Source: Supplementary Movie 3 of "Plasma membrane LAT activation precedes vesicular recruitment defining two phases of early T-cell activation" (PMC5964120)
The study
The authors film human Jurkat T cells in 3D to ask how different cellular pools of LAT, a transmembrane adapter protein needed for T-cell receptor signalling, contribute to early activation. Most of their movies show cells meeting an activating surface or an antigen-presenting cell.

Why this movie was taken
It is the unstimulated reference. A Jurkat T cell sits on a nonstimulatory coverslip, with no activating antibody. It was transfected with LAT-neon green (green, reports LAT) and Halo-VAMP7 (red, a marker of intracellular vesicles). Frames are time-lapse maximum intensity projections of lattice light sheet volumes, seen from the side, in a single panel. The printed clock runs from 00:00:00 to 00:05:41 (read as h:min:s). The scale bar is 8 µm in the first frame and 4 µm in the last, so the magnification changes; only green is visible in the last frame. The interval between frames is not stated.

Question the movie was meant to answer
How are LAT and VAMP7 distributed in an unstimulated T cell, and how do the two distributions relate to each other over time?

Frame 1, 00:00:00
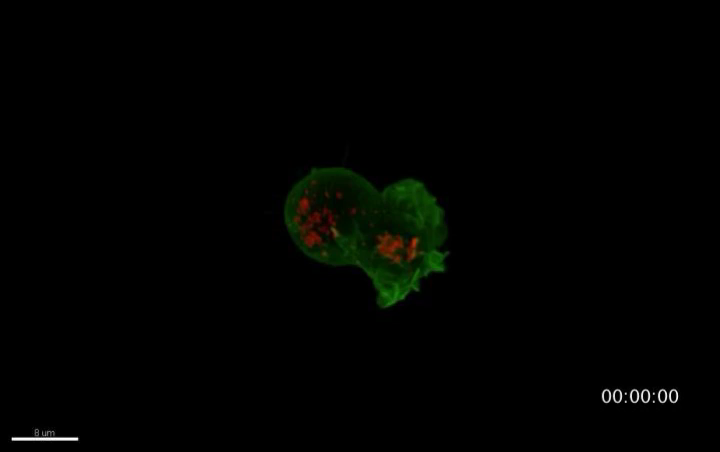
LAT is a palmitoylated membrane adapter. When the T-cell receptor is engaged, ZAP-70 phosphorylates it, and it then gathers PLCγ1, Grb2 and Gads–SLP-76 into a signalling hub. Other work finds LAT both in the plasma membrane and in internal vesicles, and implicates VAMP7, a vesicle SNARE that drives membrane fusion, in delivering the vesicular pool to the activation site. With no activating antibody here, the movie tests where the two proteins sit at rest and whether they stay apart.

At the start, LAT is mainly at the cell surface: it outlines the smooth lobe and is strongest in the ruffles and pointed protrusions of the other, where folded membrane stacks up in projection. VAMP7 vesicles are internal, clustered within each lobe, with a few scattered between, and most carry little obvious LAT. The mixed signal in the ruffled lobe's cluster and in a spot near the junction could be vesicular LAT or surface LAT projected over vesicles.

Each lobe is about 10 µm or more across, roughly Jurkat-sized, and has its own VAMP7 cluster, so this may be two touching or dividing cells rather than one constricted cell. The ruffles probably reflect ordinary actin-driven membrane activity, which doesn't require receptor triggering.

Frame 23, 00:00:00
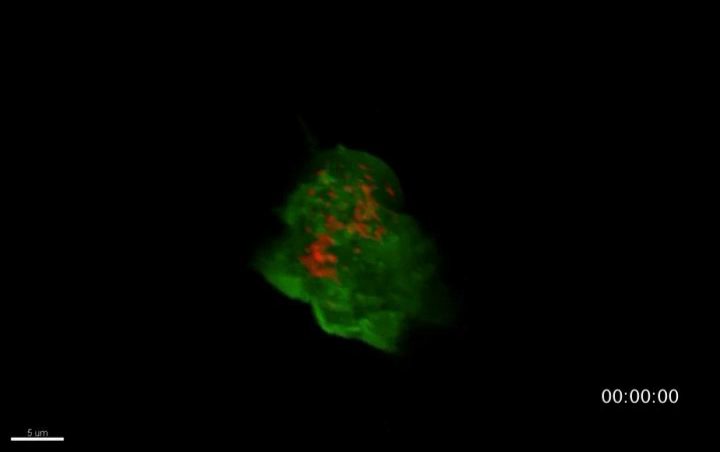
The cell or cell pair has not changed: the clock stays at zero while the view rotates and enlarges, so the apparent spreading is not growth. The new angle shows that the ruffled lobe extends broad, thin LAT-positive sheets, so many of the "pointed protrusions" I described earlier are probably such sheets seen edge-on. They resemble actin-driven lamellipodia, and they show that resting surface LAT reaches into exploratory membrane without an activating antibody.

VAMP7 vesicles still form two main internal groups, one compact in the ruffled lobe and one more scattered in the smooth lobe. Mixed signal appears over the smooth lobe's group as the other lobe's membrane rotates across it, which suggests that much of the overlap there is projection. The compact group is dominated by VAMP7, but appreciable LAT signal lies under it from every angle so far. That could be membrane in front or behind, or an internal LAT pool. One cell or two remains unresolved.

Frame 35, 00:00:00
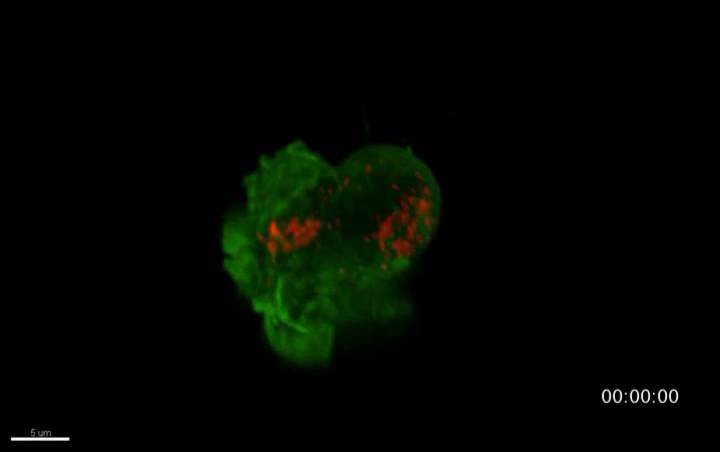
No time has passed for the cell: the clock is still at zero and the view is rotating, so the two VAMP7 groups are not moving apart. The new angle strengthens the case that LAT and the smooth lobe's VAMP7 vesicles occupy largely separate compartments at rest. As the ruffled LAT-rich membrane swings off the smooth lobe, the mixed signal there resolves into nearly pure VAMP7 vesicles beneath a thin LAT-positive surface, so most of that overlap was projection. The compact group is not resolved this way: LAT continues across it at about the strength of its surroundings, so an internal LAT pool there could be hidden by surface membrane.

The VAMP7 groups now flank a zone about 5 µm wide that is poor in both markers, with only a few vesicles along its edges. This is probably nucleus, which fills much of a Jurkat cell and excludes vesicles. No bright LAT-positive partition crosses it, as two abutting plasma membranes might produce. That weakens my earlier suggestion of two touching cells and modestly favours one lobed or incompletely divided cell, without settling it.

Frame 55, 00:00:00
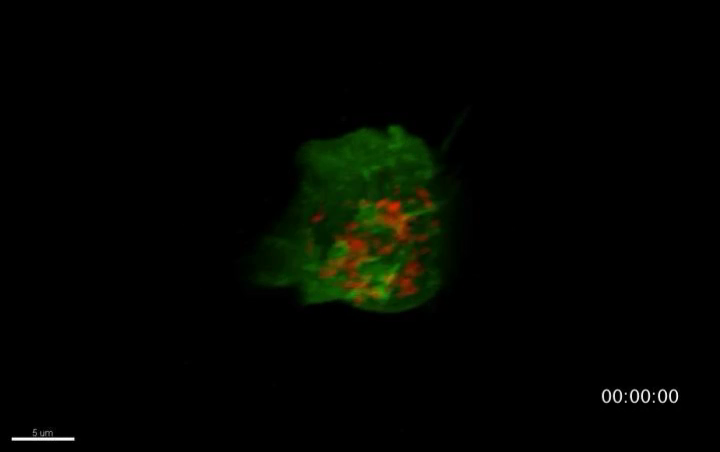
The cell has still not been given any time to act: the clock reads zero and the view has turned nearly end-on, so the VAMP7 groups have not merged nor has the cell rounded up. The two groups and the LAT-rich ruffles now lie along one line of sight, and mixed signal brightens where the ruffles pass over vesicles. For the smooth lobe's vesicles, which carried no extra LAT from the side, this again points to separate compartments, with LAT mostly on surface membrane and VAMP7 inside. The compact group is less clear, because LAT signal crossed it even from the side, so a vesicular LAT pool there cannot be excluded.

During the turn, scattered vesicles line the smooth lobe's periphery around the marker-poor zone, as expected if they occupy thin cytoplasm around a nucleus. The compact group may sit near the centrosome, which is unlabelled. Still no partition appears, modestly favouring one cell. A faint LAT-positive thread from the smooth lobe is probably a filopodium or retraction fibre. The vesicles' elongation changes with angle, so it need not mean tubules.

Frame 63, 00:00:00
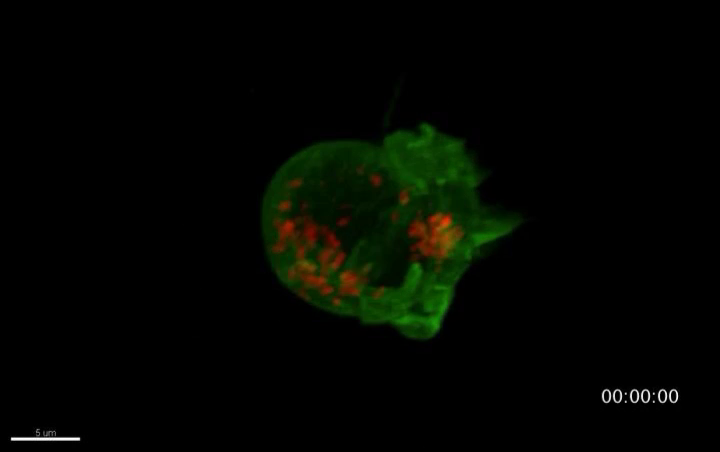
The cell has still had no time to change: the clock reads zero, and the VAMP7 groups separate again only because the view turns back toward the side. The turn again supports separate resting compartments. A blunt LAT-rich fold gave mixed signal while it crossed vesicles in the smooth lobe, then proved almost purely LAT once clear of them, so it is probably surface membrane.

The compact VAMP7 group is less clear-cut. It keeps some mixed signal through several angles, but this drifts from one flank across the cluster, as membrane at another depth would. A small LAT pool among these vesicles, or in an unlabelled neighbour such as the Golgi, remains possible.

I should soften my earlier statement that no partition appears: a faint LAT-positive band now crosses the marker-poor zone, dividing it into two darker areas. It could be a surface fold, cytoplasm between nuclear lobes, or a boundary between two cells, so cell number is again open.

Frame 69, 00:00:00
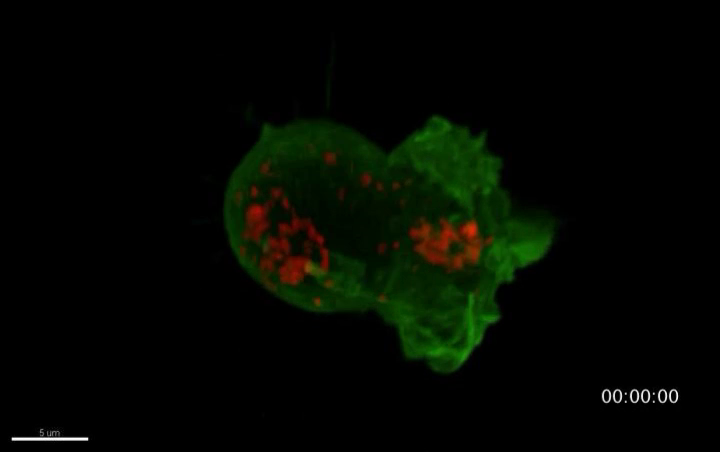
The cell has still had no time to act: the clock reads zero, and the view keeps turning toward a broad side view, so the deeper waist and wider spacing of the VAMP7 groups are not division or vesicle transport. The brightest mixed signal at the compact group slides off its outer flank along with a LAT-rich sheet, so that part was probably surface membrane. The group still does not become free of LAT: a weaker LAT signal, slightly above its surroundings and nearly twice that over the smooth lobe's vesicles, lies beneath the strong VAMP7. This could be the ruffled lobe's membrane or an internal pool. One mixed spot remains in the smooth lobe, where a LAT-positive fold meets the vesicles.

From this angle, both groups show gaps. Vesicles in the smooth lobe partly ring a space about 2 µm wide, and the compact group has a smaller hole. They may surround an unlabelled organelle, or this may be chance alignment in projection.

The LAT-positive band I took as a possible boundary has shifted toward the ruffles, leaving the marker-poor zone continuous across the waist. It was probably a surface fold, though cell number remains unsettled.

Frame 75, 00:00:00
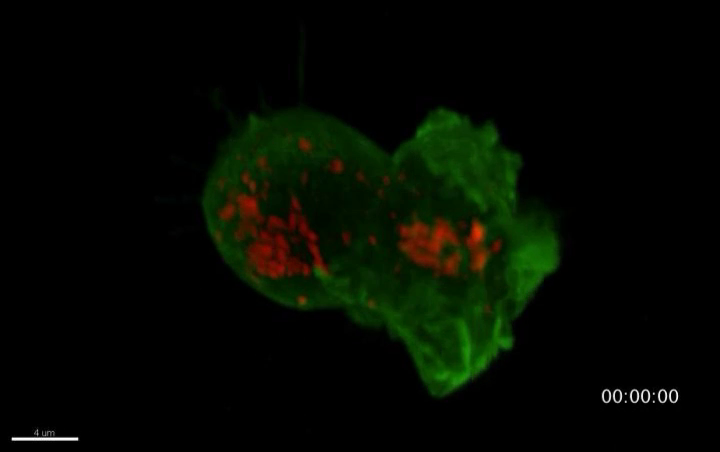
The cell has still had no time to act: the clock reads zero, so the split in the compact VAMP7 group is a change of viewing angle, not vesicles moving apart. That group is evidently at least two clusters at different depths, now separated by a narrow gap. VAMP7 dominates it, but LAT signal still lies across it at about the level of the surrounding ruffled lobe, so surface and internal LAT cannot be told apart there.

The last mixed spot, in the smooth lobe, also largely resolves: the LAT-positive fold now meets only the tip of a row of vesicles, so surface membrane probably explains that overlap too. A dim vesicular LAT pool is still not excluded.

I should weaken my suggestion that vesicles in the smooth lobe ring an organelle, because the apparent ring has narrowed into a row beside a dense patch, so it was at least partly chance alignment. In the ruffled lobe, one LAT-rich ridge becomes two roughly parallel ones, consistent with separate thin membrane folds seen edge-on. Faint LAT-positive threads around the smooth lobe are probably filopodia or retraction fibres.

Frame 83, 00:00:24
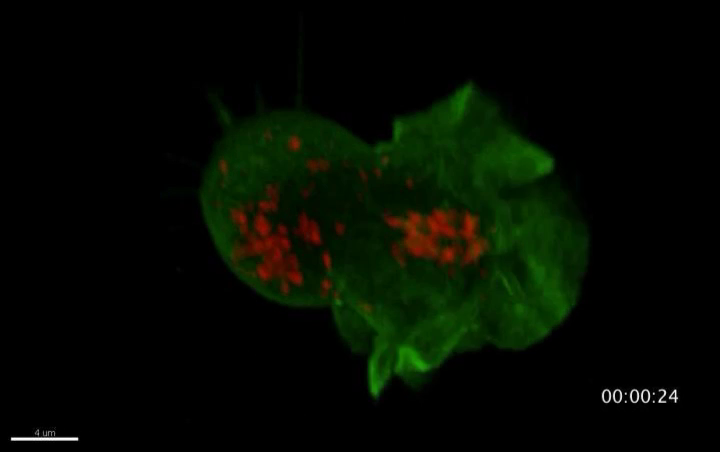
The clock is now running and the view has stopped turning: the smooth lobe's outline and threads stay almost fixed, so these changes belong to the cell. The ruffled lobe is remodelling its surface without receptor triggering. Its blunt outer fold unfurls into a broad LAT-positive sheet, advancing roughly 2 µm in 24 s, while the large lower point collapses into narrower folds and new angular sheets rise above. This speed suits actin-driven ruffling, though actin is unlabelled. LAT is probably carried with the membrane, brighter where it folds than where it spreads, so the brightening need not mean delivery of new LAT.

VAMP7 vesicles stay in the cell body and do not visibly enter the sheets, even as they rearrange locally. The smooth lobe's row breaks into separate clumps, arguing against a stable tubule, while the gap in the compact group narrows. This is probably short-range motor-driven or passive jostling. The marker-poor zone and waist persist, with no sign of division.

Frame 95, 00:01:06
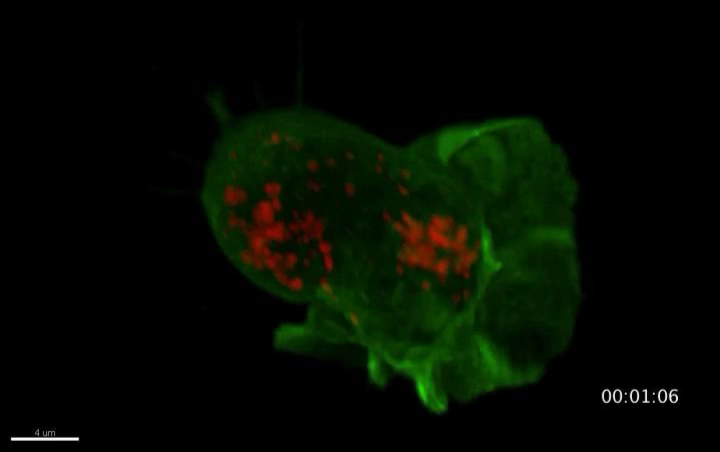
The ruffled lobe keeps rebuilding its sheets without moving the cell body. Its two upper angular sheets first draw in to rounded lobes, then from about 45 s spread and merge into one broad, thin sheet with a LAT-bright folded rim. Below, pointed folds flatten and new ones form, while a flap extends about 3.5 µm along the waist in roughly 20 s. This turnover suits cycles of actin assembly and collapse. Jurkat cells are known to lack PTEN, so high PIP3 may feed Rac-driven ruffling without receptor triggering.

A LAT-bright crest appears at about 52 s where the outer sheet meets the cell body, beside the compact VAMP7 group. That group barely moves or shrinks, so the crest is probably folded surface membrane rather than a fused vesicle pool.

VAMP7 vesicles still stay out of the sheets. The smooth lobe's row re-forms along the marker-poor zone, so its earlier break-up was temporary; vesicles probably follow confined cytoplasm there. One mixed spot at the waist lies along a LAT-positive ridge, so overlap remains ambiguous.

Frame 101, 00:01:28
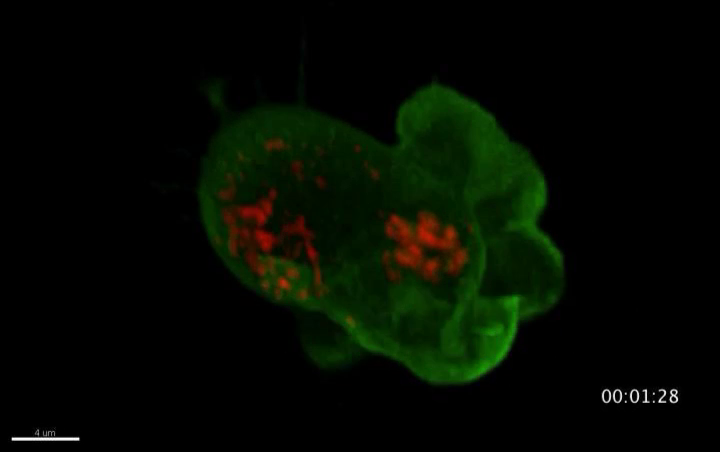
The ruffled lobe breaks up its broad LAT-positive sheet into several rounded lobes, still without visibly moving the cell body. The biggest change comes by 01:20: the upper folded edge opens into a lobe about 2 µm higher, while pointed folds below become a curled, LAT-rimmed cup. The cell image updates only every second clock step, so this may be less abrupt than it looks, but such speed suggests sheets swinging open as well as actin assembly. By 01:28 the cup's rim has risen over its hollow. It resembles a macropinocytic cup, but no internalised vacuole is visible.

The LAT-bright crest thins into a smooth ridge while the neighbouring compact VAMP7 group stays intact and shifts only about 0.6 µm toward the smooth lobe, supporting folded membrane.

A sharp-edged LAT patch appears over vesicles in the smooth lobe as the waist flap thins and recedes. Because LAT also fills the space between vesicles, this is probably a sheet pressed against the lobe, perhaps that flap, rather than LAT entering VAMP7 vesicles.

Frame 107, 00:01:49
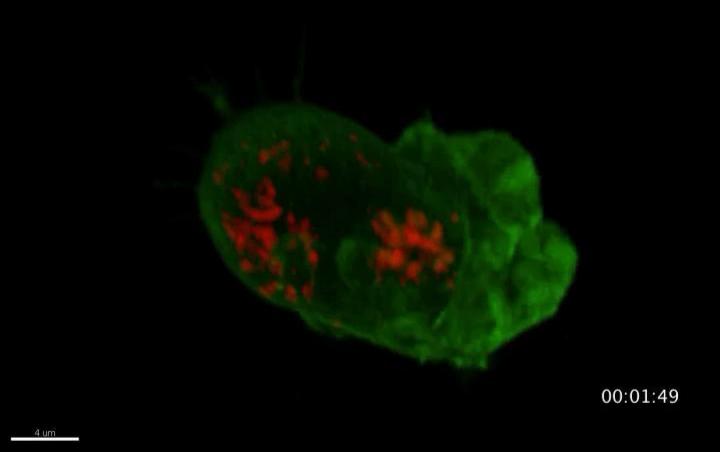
The ruffled lobe now folds its broad LAT-positive sheets back against the body. By 01:35 the middle lobe narrows to a point; by 01:42 the sheets have crumpled into angular ridges, and the upper lobe ends about 2 µm lower. The outer edge bulges again by 01:49, so protrusion continues locally. LAT brightens where membrane bunches up, as expected if a fixed surface pool is refolded, probably as actin support collapses.

The cup's hollow disappears by 01:35 without an obvious vacuole, which weakens the macropinocytosis reading. A LAT-positive crescent that sharpens beside the compact VAMP7 group at about 01:42 could be a surface fold or an internal membrane.

The LAT patch over the smooth lobe fades as the waist flap recedes, leaving the VAMP7 vesicles in place, first around an oval gap. This supports an overlying sheet. The compact group shifts only about 0.7 µm away from the ruffles, together with the neighbouring ridge, and still sends no visible vesicles into them.

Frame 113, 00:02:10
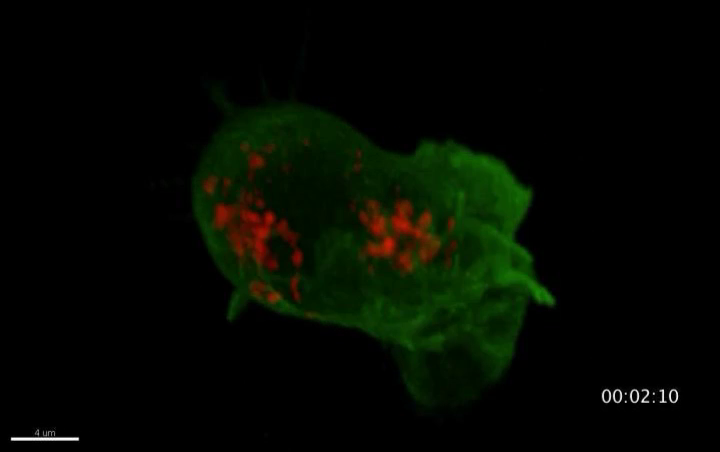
The ruffled lobe redirects its protrusion from its outer end to its underside. A dim LAT-positive lobe emerges below by 01:56 and reaches about 2.5 µm beyond the old edge by 02:10. Its faint signal suggests thin, unfolded membrane, probably an actin-driven sheet, though a bleb is possible. Meanwhile the outer bulge sharpens to a point by 02:03, then abruptly collapses into LAT-bright folds ending in a narrow finger. LAT again looks redistributed with folding membrane rather than newly delivered.

The smooth lobe, quiet until now, shows a blunt LAT-positive projection about 1.5 µm long at 02:10, so protrusion isn't exclusive to the ruffled lobe.

VAMP7 vesicles enter neither new protrusion. The compact group moves slightly under 1 µm toward the smooth lobe, partly with the cell body, while two small clumps remain near the LAT ridge. The LAT crescent beside this group outlasts several ruffle changes before blurring into a broad patch; that persistence makes an internal, largely VAMP7-free membrane more plausible, but a surface fold remains possible.

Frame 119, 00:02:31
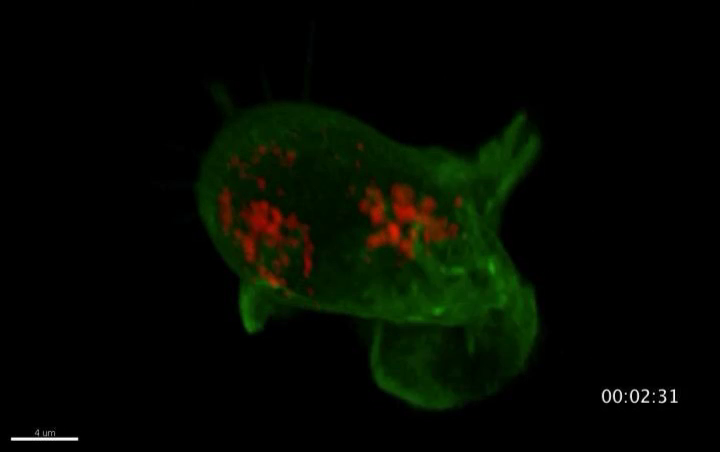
The ruffled lobe gathers some of its surface into narrow projections while spreading it elsewhere. The upper LAT-positive sheet sharpens at one corner by 02:17, then by 02:31 becomes a forked projection about 5 µm long. The neighbouring finger merges into a broad ridge and withdraws, leaving a concave edge, so this is probably local actin assembly beside collapse. The underside protrusion widens by nearly 2 µm and gains a LAT-bright rim around a dim centre. That could be a curled sheet or cup, or a bleb seen edge-on. The smooth lobe's projection also lengthens and broadens.

VAMP7 vesicles rearrange locally but enter none of these protrusions. Bright LAT puncta and streaks without VAMP7 appear near the ruffle base, vanish and return; they may be small folds or a separate vesicular pool. A LAT-positive spot persists within the compact VAMP7 group, ending largely in a gap between vesicles, so it may be neighbouring membrane. The earlier broad LAT patch fades, weakening my case for a stable internal membrane there.

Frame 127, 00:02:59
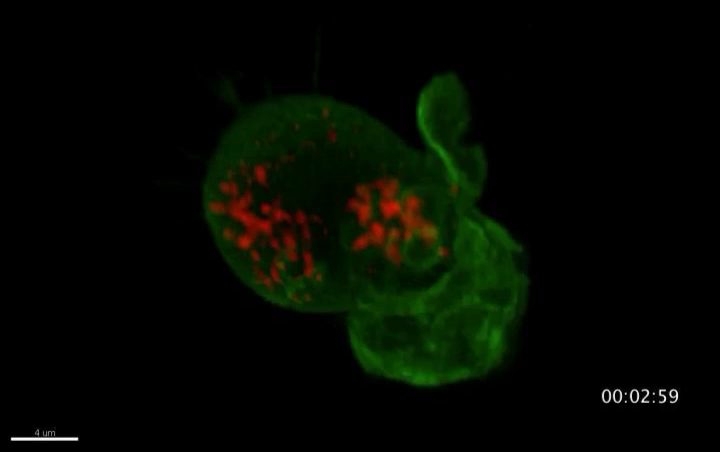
The ruffled lobe keeps reshaping its LAT-positive surface. Its forked projection fills into a thin, bright-edged sheet by 02:45, then within one image update, about 7 s ending at 02:59, curls toward the smooth lobe, its tip moving about 4 µm. So large and abrupt a move suggests a sheet swinging or buckling rather than growing by actin assembly alone. The underside protrusion withdraws by about 1.4 µm and wrinkles, while the smooth lobe's projection, lengthening earlier, retracts completely.

A LAT-rimmed ring about 2 µm wide appears beside the compact VAMP7 group by 02:45 and persists through 02:59 as nearby LAT-bright patches come and go. It is my best candidate so far for a macropinosome, whose membrane would carry surface LAT inward, but closure was not seen and a cup viewed face-on remains possible.

VAMP7 does not outline the ring; mixed signal occurs where it meets the vesicles, so overlap remains possible. The compact group shifts just under 1 µm toward the smooth lobe, whose vesicles regroup locally. Neither group visibly supplies the protrusions.

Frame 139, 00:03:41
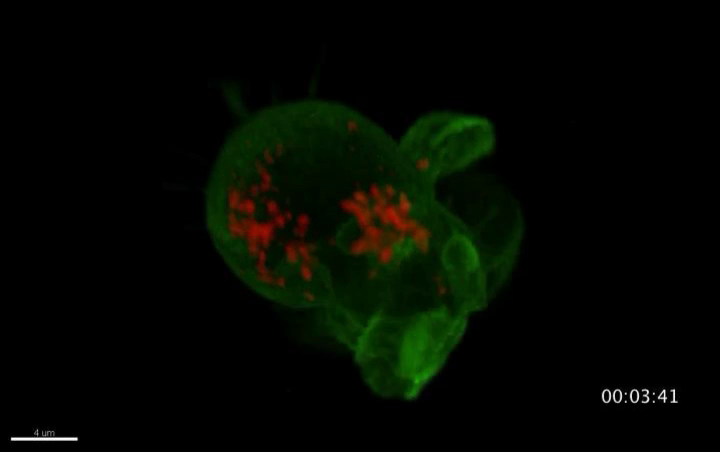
The ruffled lobe collapses its broad underside sheet and may be internalising some of its membrane. The sheet holds until about 03:20, then folds into a narrow, LAT-bright point, while a dim rounded sheet opens at the outer side. The upper projection shortens and swings outward, away from the smooth lobe, mostly after 03:20.

The LAT-rimmed ring beside the compact VAMP7 group shrinks steadily, from about 2.1 µm rim to rim to about 1.7 µm by 03:27 and 1.2 µm by 03:34, then becomes a bright filled patch. Macropinosomes in other cells shrink by losing fluid and membrane, and unstimulated T cells are known to take up fluid this way (PMC6954116), so this fits one, though a closing cup remains possible. A second ring, about 2 µm wide, forms from a bright fold by 03:13 and persists as the surrounding ruffles change, another candidate. Neither gains a VAMP7 coat.

One VAMP7 spot sits at the upper projection's base, and another shifts about 2 µm toward the lower ruffles, then becomes small, faint dots. This could be splitting, dispersal or fusion. VAMP7 vesicles may thus approach ruffle bases, but the main groups stay internal.

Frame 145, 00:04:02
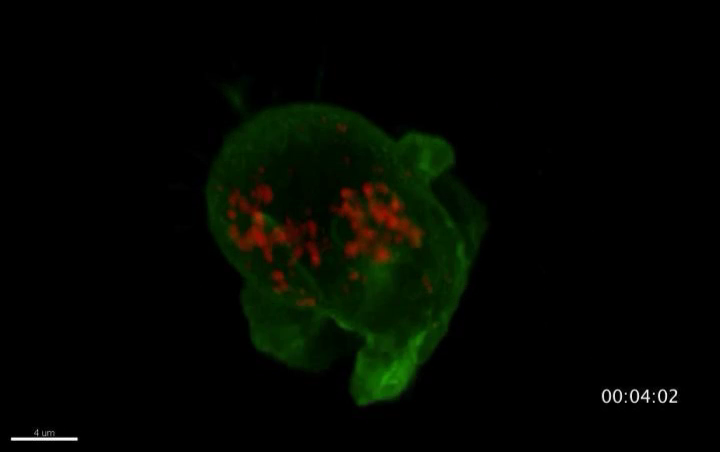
The ruffled lobe draws in its older protrusions while new membrane spreads beside the smooth lobe, so protrusion shifts around the cell without a trigger. The upper projection shortens by about 2 µm and the dim outer sheet withdraws similarly. A thin LAT-positive sheet emerges beneath the smooth lobe by 03:48 and reaches nearly 4 µm beyond it. The underside point sharpens into a LAT-bright crest, then dims into a blunter flap by 04:02, again suggesting refolding of surface LAT.

The second LAT-rimmed ring persists until 03:59, then gives way to a flat ridge within one image update. That weakens my macropinosome reading and favours a surface cup that opened or collapsed. A fainter ring on the compact VAMP7 group's nuclear side persists and could be an internal vacuole.

VAMP7 vesicles in the smooth lobe spread toward the compact group, which loosens slightly. A LAT-positive line crossing the smooth-lobe vesicles is probably a fold. The spot at the upper projection's base fades by 03:55; fusion, movement or bleaching could explain that.

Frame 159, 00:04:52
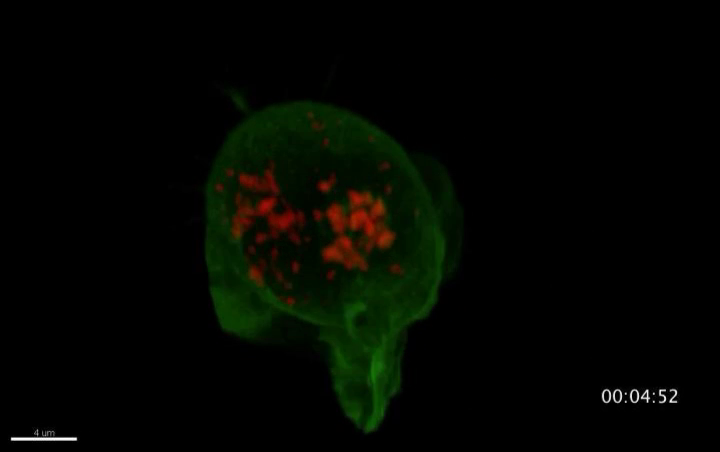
The cell draws its two lobes into one rounder body and gathers its underside membrane into a tail. The waist smooths out, leaving both VAMP7 groups within one nearly continuous LAT-positive contour. This favours a single lobed cell over two touching cells, though projection could hide a boundary. Cortical actomyosin tension could drive the rounding.

The upper projection is absorbed by about 04:27, and the sheet beneath the smooth lobe retracts before a broader flap spreads there. The underside flap tapers, its tip advancing about 1.5 µm. A LAT-bright streak sharpens along it by 04:20, stays bright until about 04:45, then dims abruptly by 04:52 while the tail persists, as expected for a fold opening rather than LAT delivery. A LAT-rimmed curl at its base by 04:45 is probably another fold or cup.

The compact VAMP7 group shifts just over 1 µm toward the smooth lobe as the body's outer edge draws in, and no VAMP7 visibly enters the tail. As LAT-rich surface clears from around that group, LAT begins to stand out within it, about 30% above its surroundings by 04:45. This favours an internal LAT pool close to those vesicles, since the smooth lobe's vesicles gain much less contrast. The LAT line over the smooth-lobe vesicles disappears, supporting a fold, and the ring beside the compact group is lost, weakening my vacuole reading.

